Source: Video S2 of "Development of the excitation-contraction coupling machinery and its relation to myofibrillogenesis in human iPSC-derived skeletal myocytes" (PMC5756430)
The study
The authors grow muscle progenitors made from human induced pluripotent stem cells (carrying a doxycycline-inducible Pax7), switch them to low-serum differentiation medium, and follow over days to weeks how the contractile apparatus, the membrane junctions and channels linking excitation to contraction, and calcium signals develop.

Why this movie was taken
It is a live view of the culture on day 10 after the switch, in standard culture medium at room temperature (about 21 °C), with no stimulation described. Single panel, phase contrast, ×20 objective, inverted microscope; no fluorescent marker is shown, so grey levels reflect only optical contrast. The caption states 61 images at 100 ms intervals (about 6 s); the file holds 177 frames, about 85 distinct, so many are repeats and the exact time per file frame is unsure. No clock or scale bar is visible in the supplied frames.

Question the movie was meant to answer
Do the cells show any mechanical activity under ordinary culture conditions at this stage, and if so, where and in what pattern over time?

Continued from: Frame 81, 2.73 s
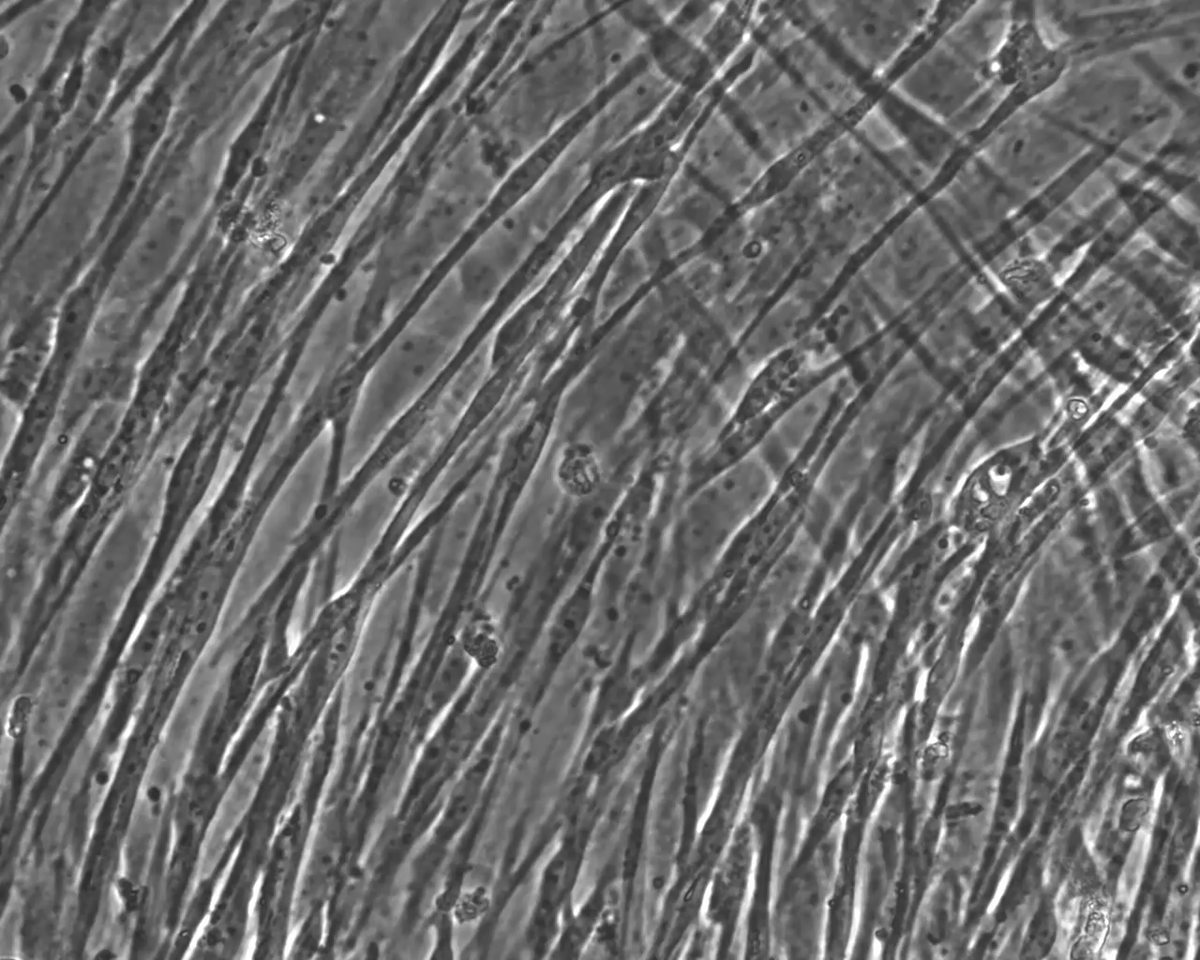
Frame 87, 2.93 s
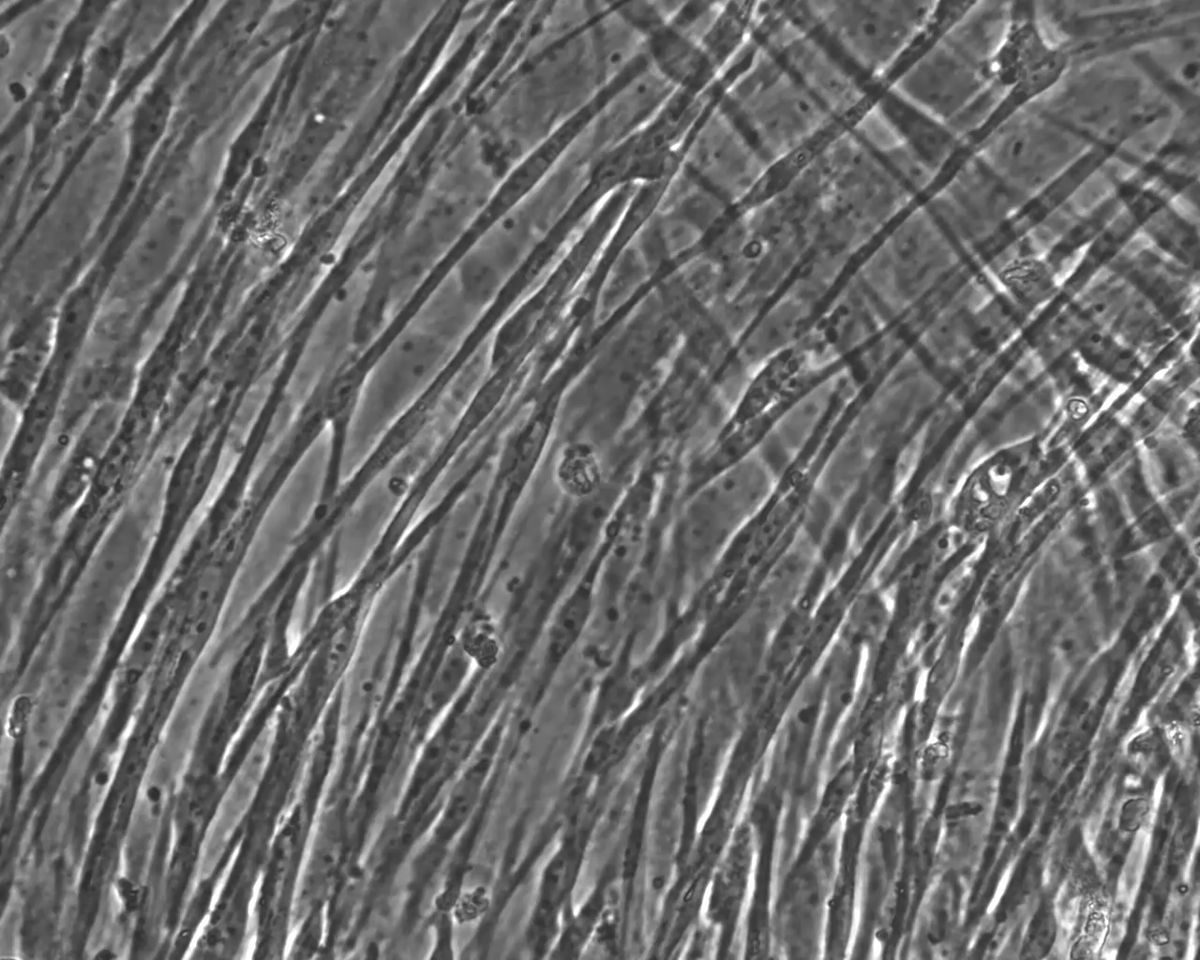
The myotubes are still at rest, and no second twitch begins. The group that contracted earlier, the vacuolated cells beside it and the debris attached to the dense cells below all keep their positions, and the parallel myotubes across the rest of the culture do not shorten either. Any differences are no larger than the flicker between neighbouring frames.

This short stretch adds only that the pause since the twitch began now exceeds 2 s by the file's uncertain timing. The cells also show no slow creep in either direction, so passive recoil seems complete and the sheet is probably held by a steady balance between resting tension, neighbours and anchorage. Cytosolic calcium has presumably stayed below the level that would visibly shorten these cells, but phase contrast cannot show whether the membrane is electrically silent or the sarcoplasmic reticulum is refilling toward another release.

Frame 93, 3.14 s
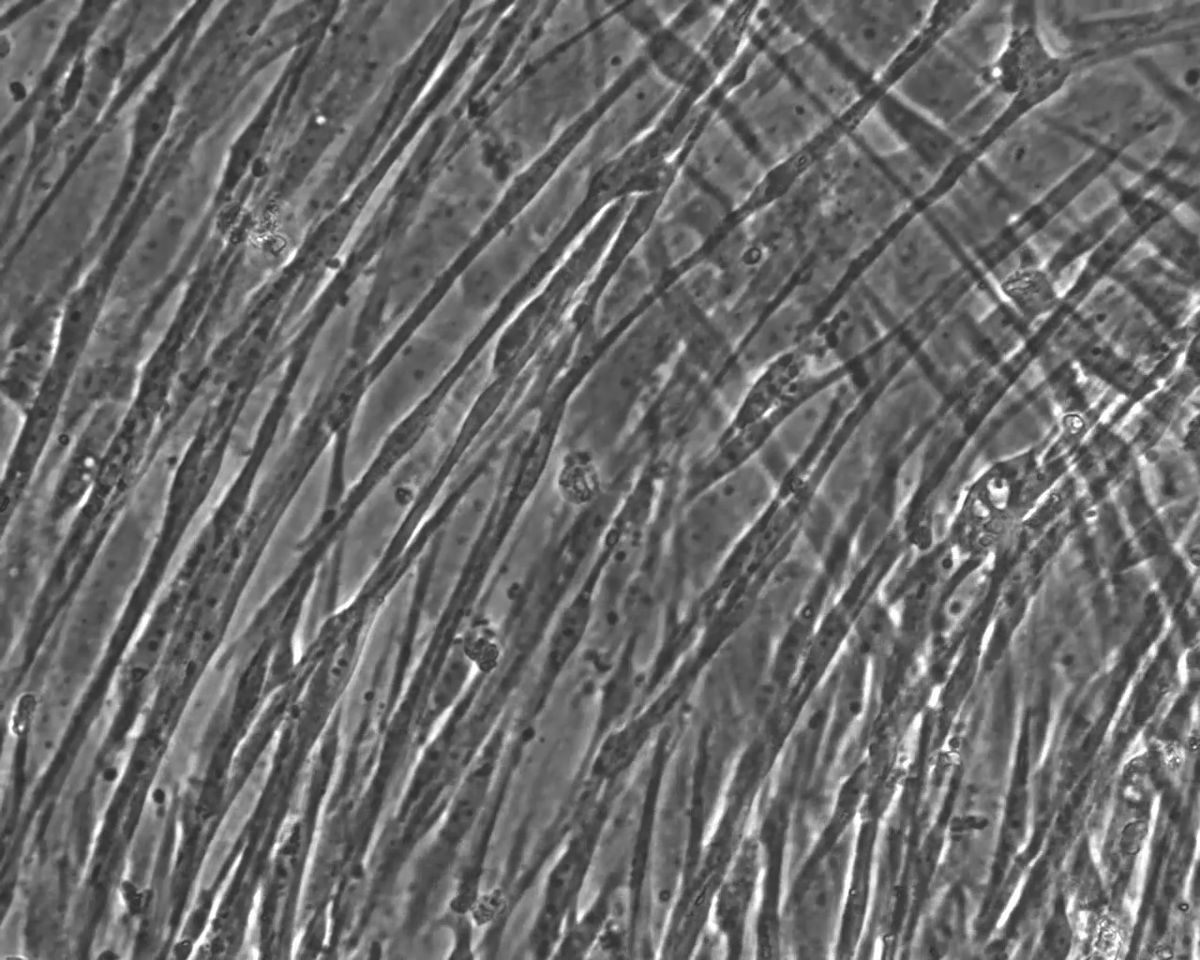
A second contraction begins, about 2.25 s after the first, and it starts on the far side. At 3.03 s the branched bundle between the middle and the far edge has already moved, in places by half its eventual distance, while the dense cells, the vacuolated group and the myotube end beside it are still at rest. By 3.14 s those dense cells have been pulled away from the crossing layer too. There the myotube end again travels about twice as far as the vacuoles. The dense cells move about twice as far as the bundle, and debris on the lower middle myotubes swings toward the dense region.

Because the bundle moves first, it cannot be passively dragged by the dense region, so it must contain or adjoin cells making their own force. Two active regions separated by less than about 0.1 s suggest a shared trigger or spread between electrically coupled myotubes; in cultured rat myotubes, spontaneous action potentials are often nearly synchronous across the culture (PMC5095645). Such conduction would take far less than 0.1 s here, so slower force development in the dense cells or a separate trigger may add to the delay. Mechanical dragging could still start the dense cells, but phase contrast cannot show it. This pull has not yet reversed.

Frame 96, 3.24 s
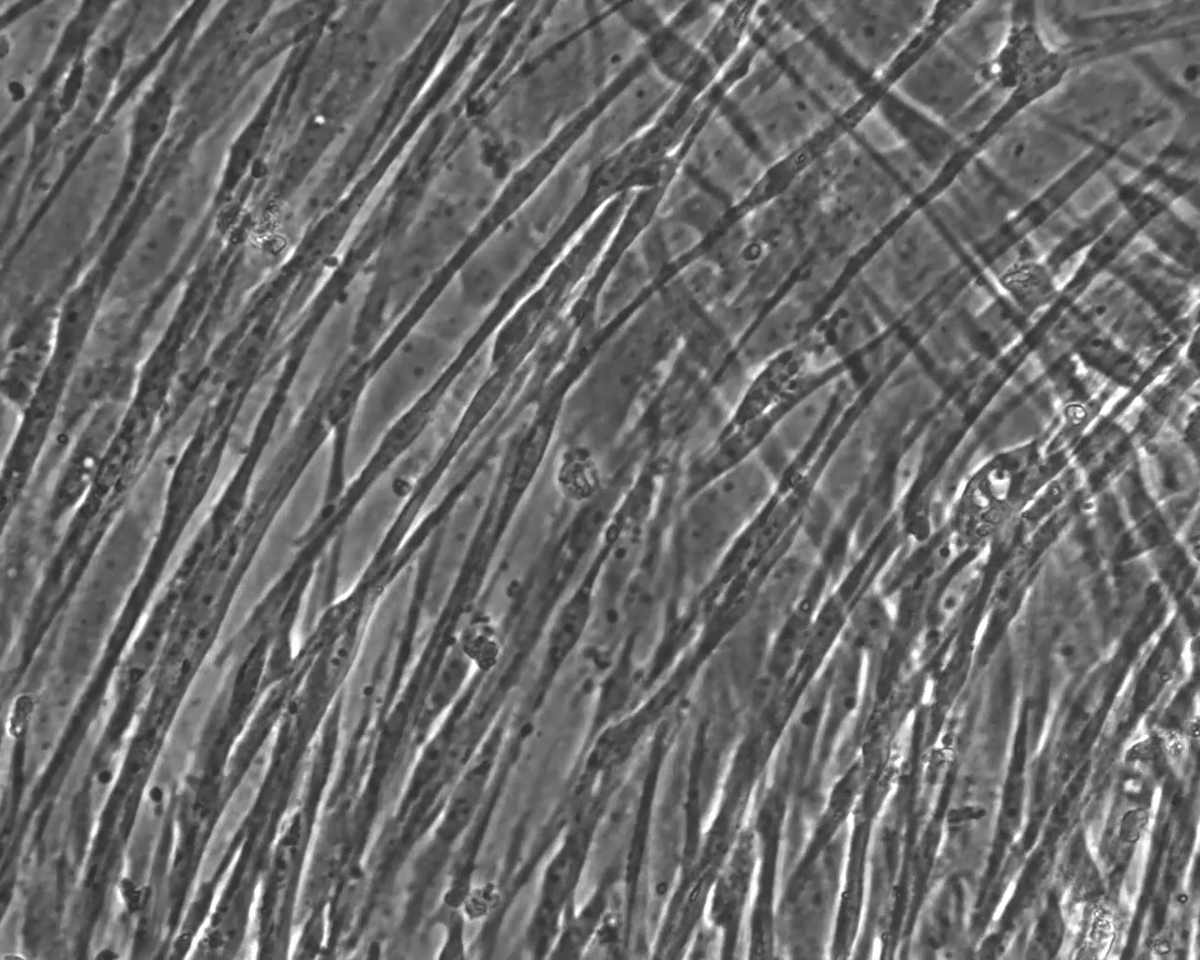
The second contraction is already giving way to relaxation. By 3.24 s, one image after the fullest pull yet seen in this event, the myotube end, the vacuoles, the rounded body beyond them and the debris on the dense cells have moved back toward the crossing layer. The branched far-side bundle recoils as well, and debris on the lower middle myotubes, which had swung toward the dense region, shifts back. Roughly a third to two-fifths of the pull remains in each of these regions.

The bundle led the pull, yet bundle and dense cells are now unloading together at this sampling. Pull and recoil repeat the first event, which strengthens the case for a second twitch in the same cells. Probably calcium is again being cleared, crossbridges are detaching, and stretched neighbours and anchorage are pulling the sheet back. With images about 100 ms apart, no plateau is resolved between shortening and recoil. Whether the cells have fully regained resting length is not yet clear.

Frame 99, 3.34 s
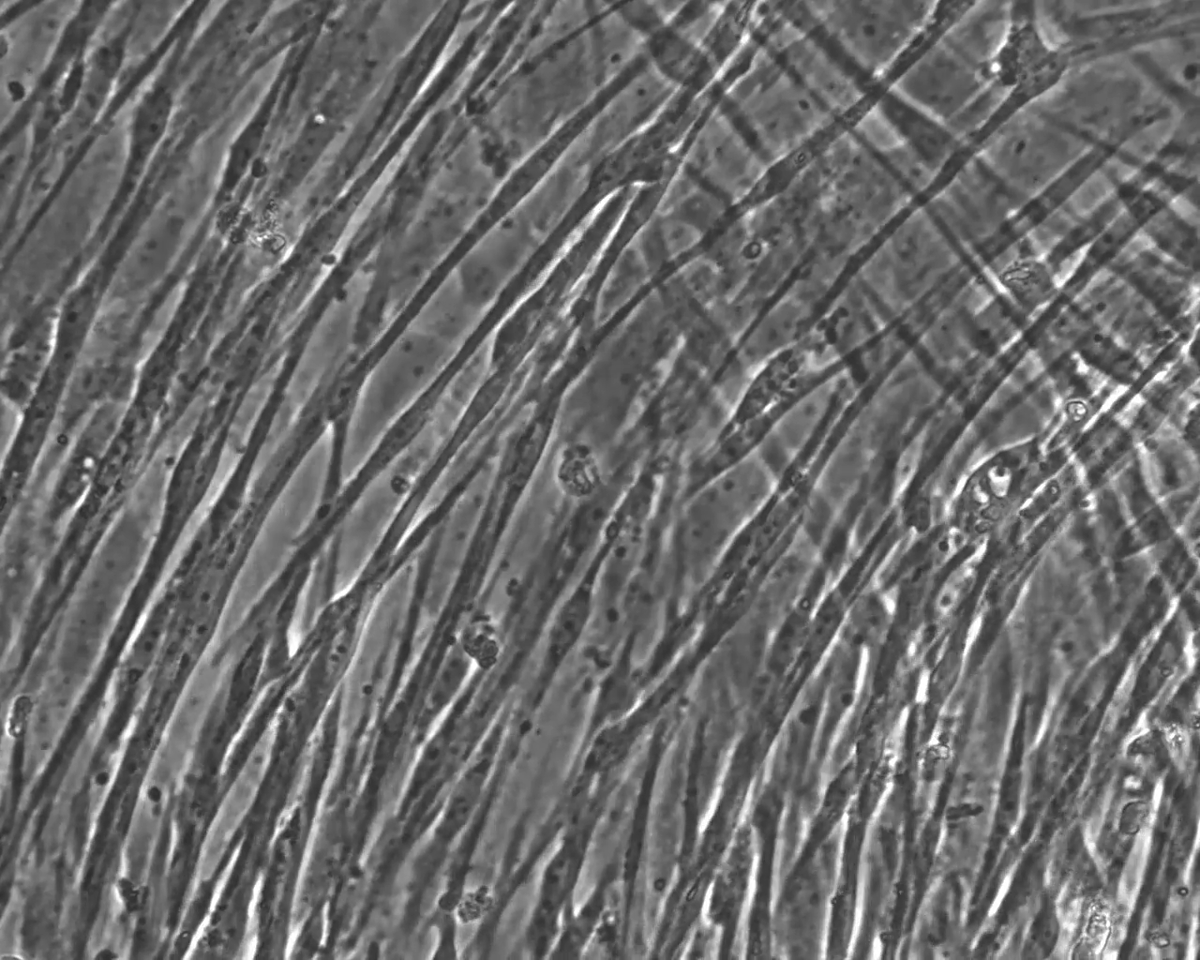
The second relaxation enters its slower, smaller phase, as the first did. By 3.34 s only about a tenth of the pull remains. The myotube end beside the vacuolated group has slipped farther toward the crossing layer, and the vacuoles and the debris on the dense cells below have moved the same way. Bodies riding on the lower middle myotubes keep swinging away from the dense region, continuing the reversal of the earlier sideways pull, and the far-side bundle also slides back most of its remaining distance.

A large recoil followed by a smaller one in both events suggests the same coupled cells release tension along the same mechanical path. Probably calcium has fallen enough that few crossbridges still hold, and elastic neighbours working against viscous drag complete the return. Slow calcium clearance at room temperature could also leave such a tail, and phase contrast cannot separate the two. Whether resting length is fully restored awaits a longer quiet period.

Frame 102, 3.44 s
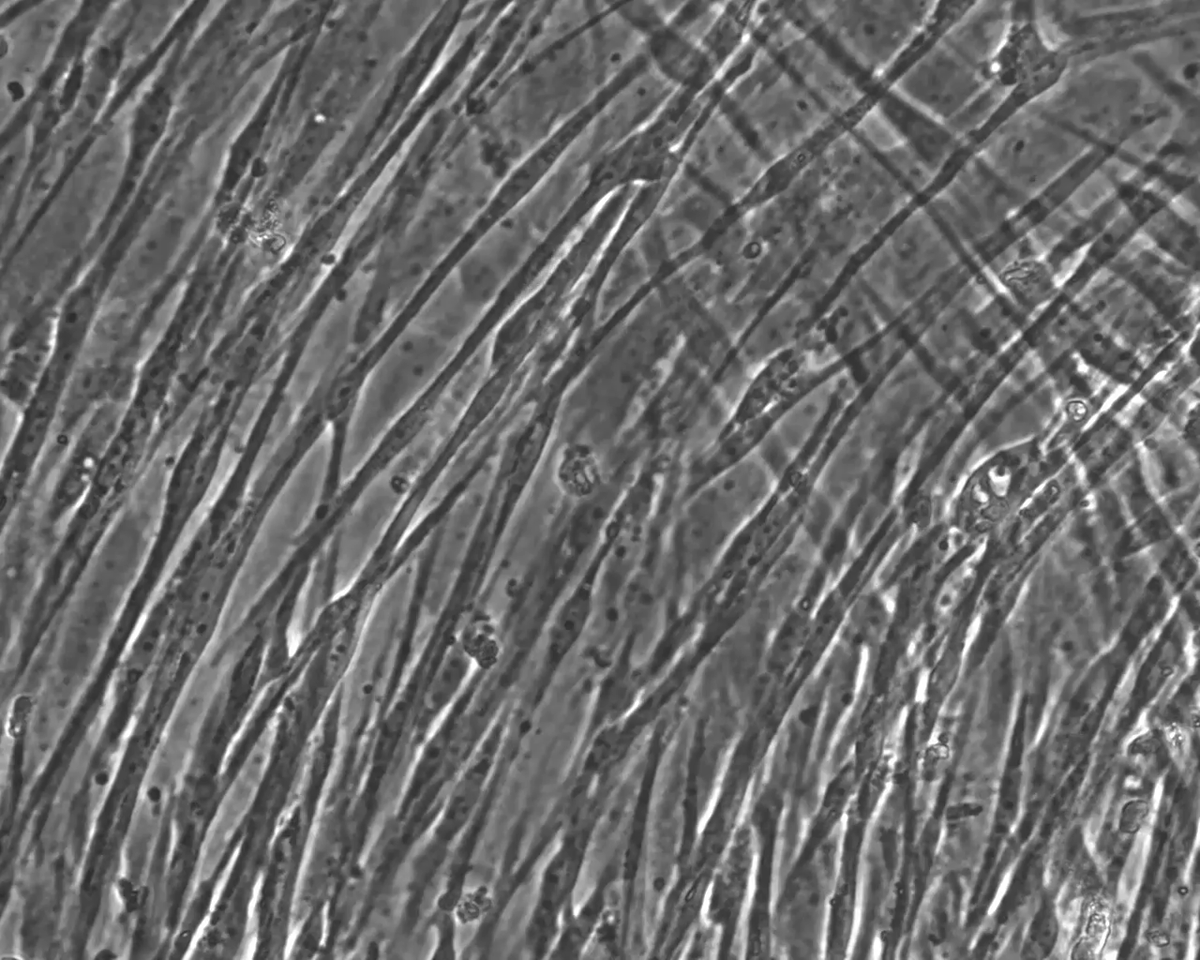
The fast part of the second twitch is over, and the cells are settling slowly. The myotube end beside the vacuolated group, the vacuoles, the debris on the dense cells and the myotubes of the lower middle each slip by only a few percent of the original pull toward rest, so somewhat less than a tenth of it is left. No cells begin a new pull.

The large movements, from the far-side bundle's first shift at 3.03 s to the main recoil, took about 0.3 s, as in the first twitch, so the two relaxations cannot be told apart at this sampling. The absence of an immediate third pull again suggests a single brief activation, with calcium probably now below the level that sustains strong force. The remaining creep could be residual calcium or passive viscoelastic settling.

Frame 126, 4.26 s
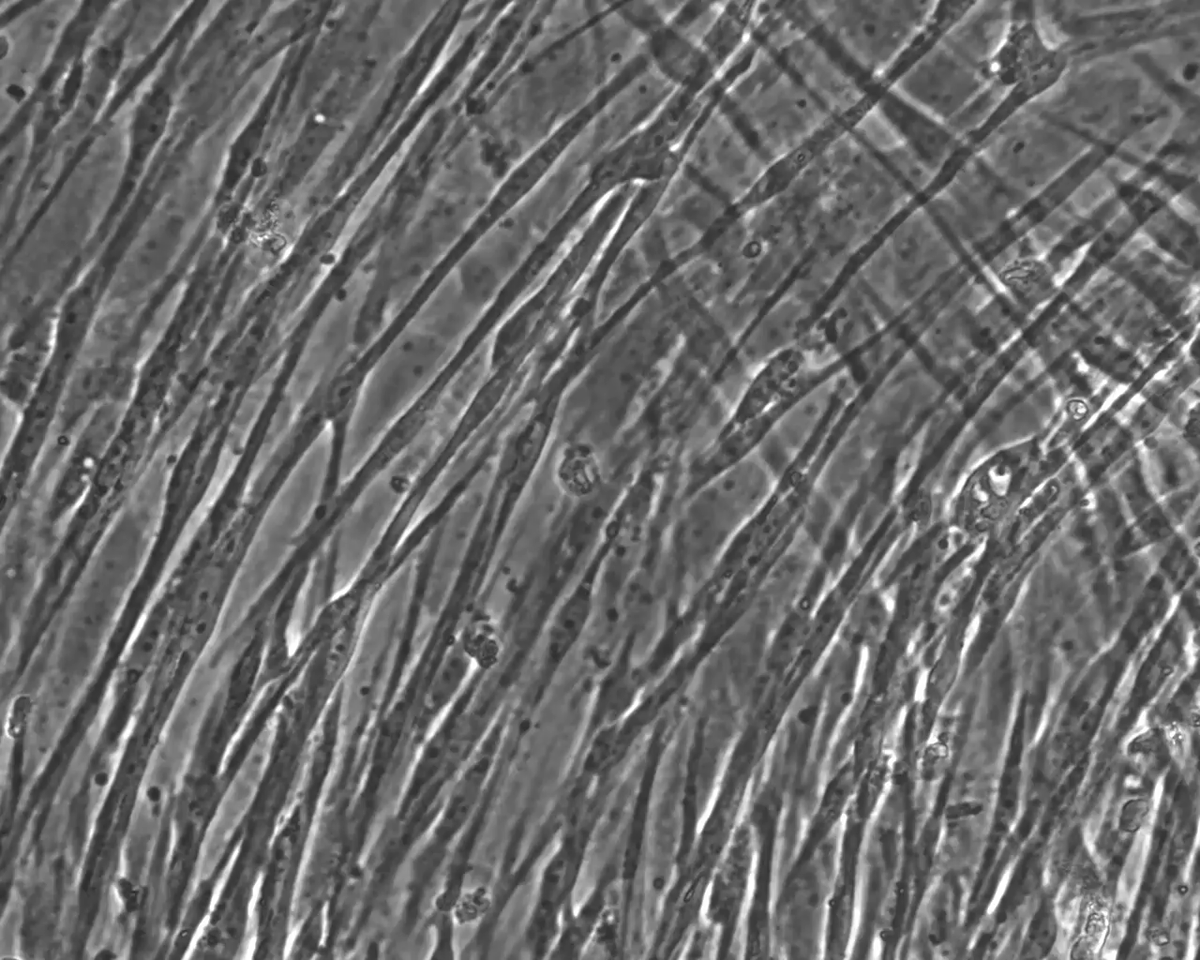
The myotubes are back in a resting phase, reached gradually. The myotube end beside the vacuolated group, the vacuoles, the dense cells and the far-side bundle creep toward rest ever more slowly, from somewhat less than a tenth of the pull to about 2% by 4.26 s, and no cell shortens. The second twitch therefore leaves a slow mechanical aftermath of the same kind as the first.

A tail lasting around a second is long for a single calcium transient in skeletal muscle, so viscoelastic settling of cells and matrix is the likelier cause, though slow calcium clearance at room temperature could contribute. As after the first event, one activation was followed by quiet rather than a burst of repeated twitches. Only about 1.2 s has passed since the second pull began, less than the earlier interval of about 2.25 s, so this quiet cannot yet distinguish regular pacing from irregular triggering.

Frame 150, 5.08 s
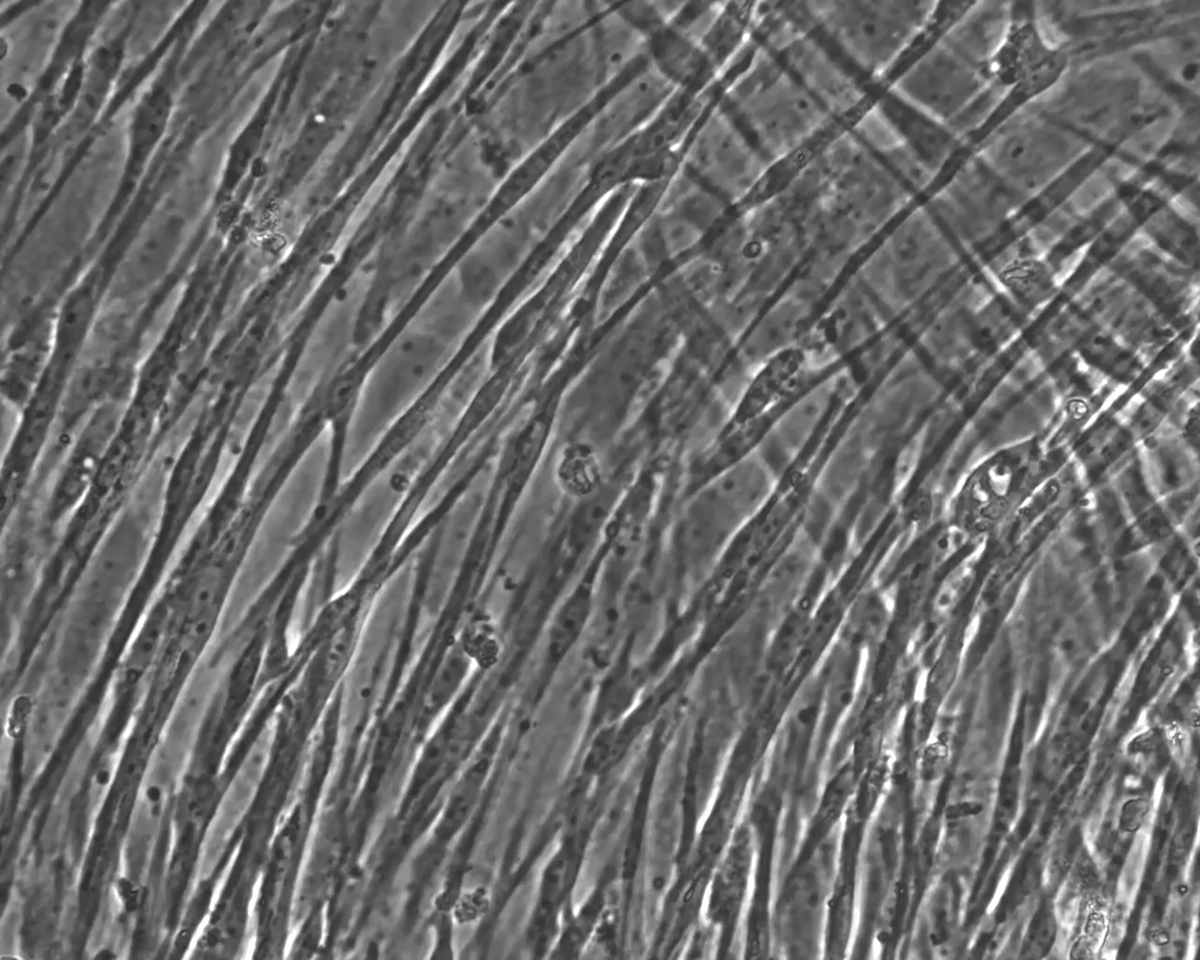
The myotubes stay at rest, and no third contraction begins. The myotube end beside the vacuolated group, the vacuoles, the debris on the dense cells and the far-side bundle lose the last measurable trace of the second pull and then hold their places. The remaining differences are no larger than the flicker between neighbouring frames.

About 2.05 s has now passed since the second pull began at 3.03 s, still a little short of the roughly 2.25 s that separated the first two onsets. If a regular pacemaker-like process drives these cells, the next pull should come near 5.3 s; a clearly earlier or later one would favour less regular triggering. Calcium has probably stayed below the level for visible force, but subthreshold depolarizations or small local releases could be occurring unseen.

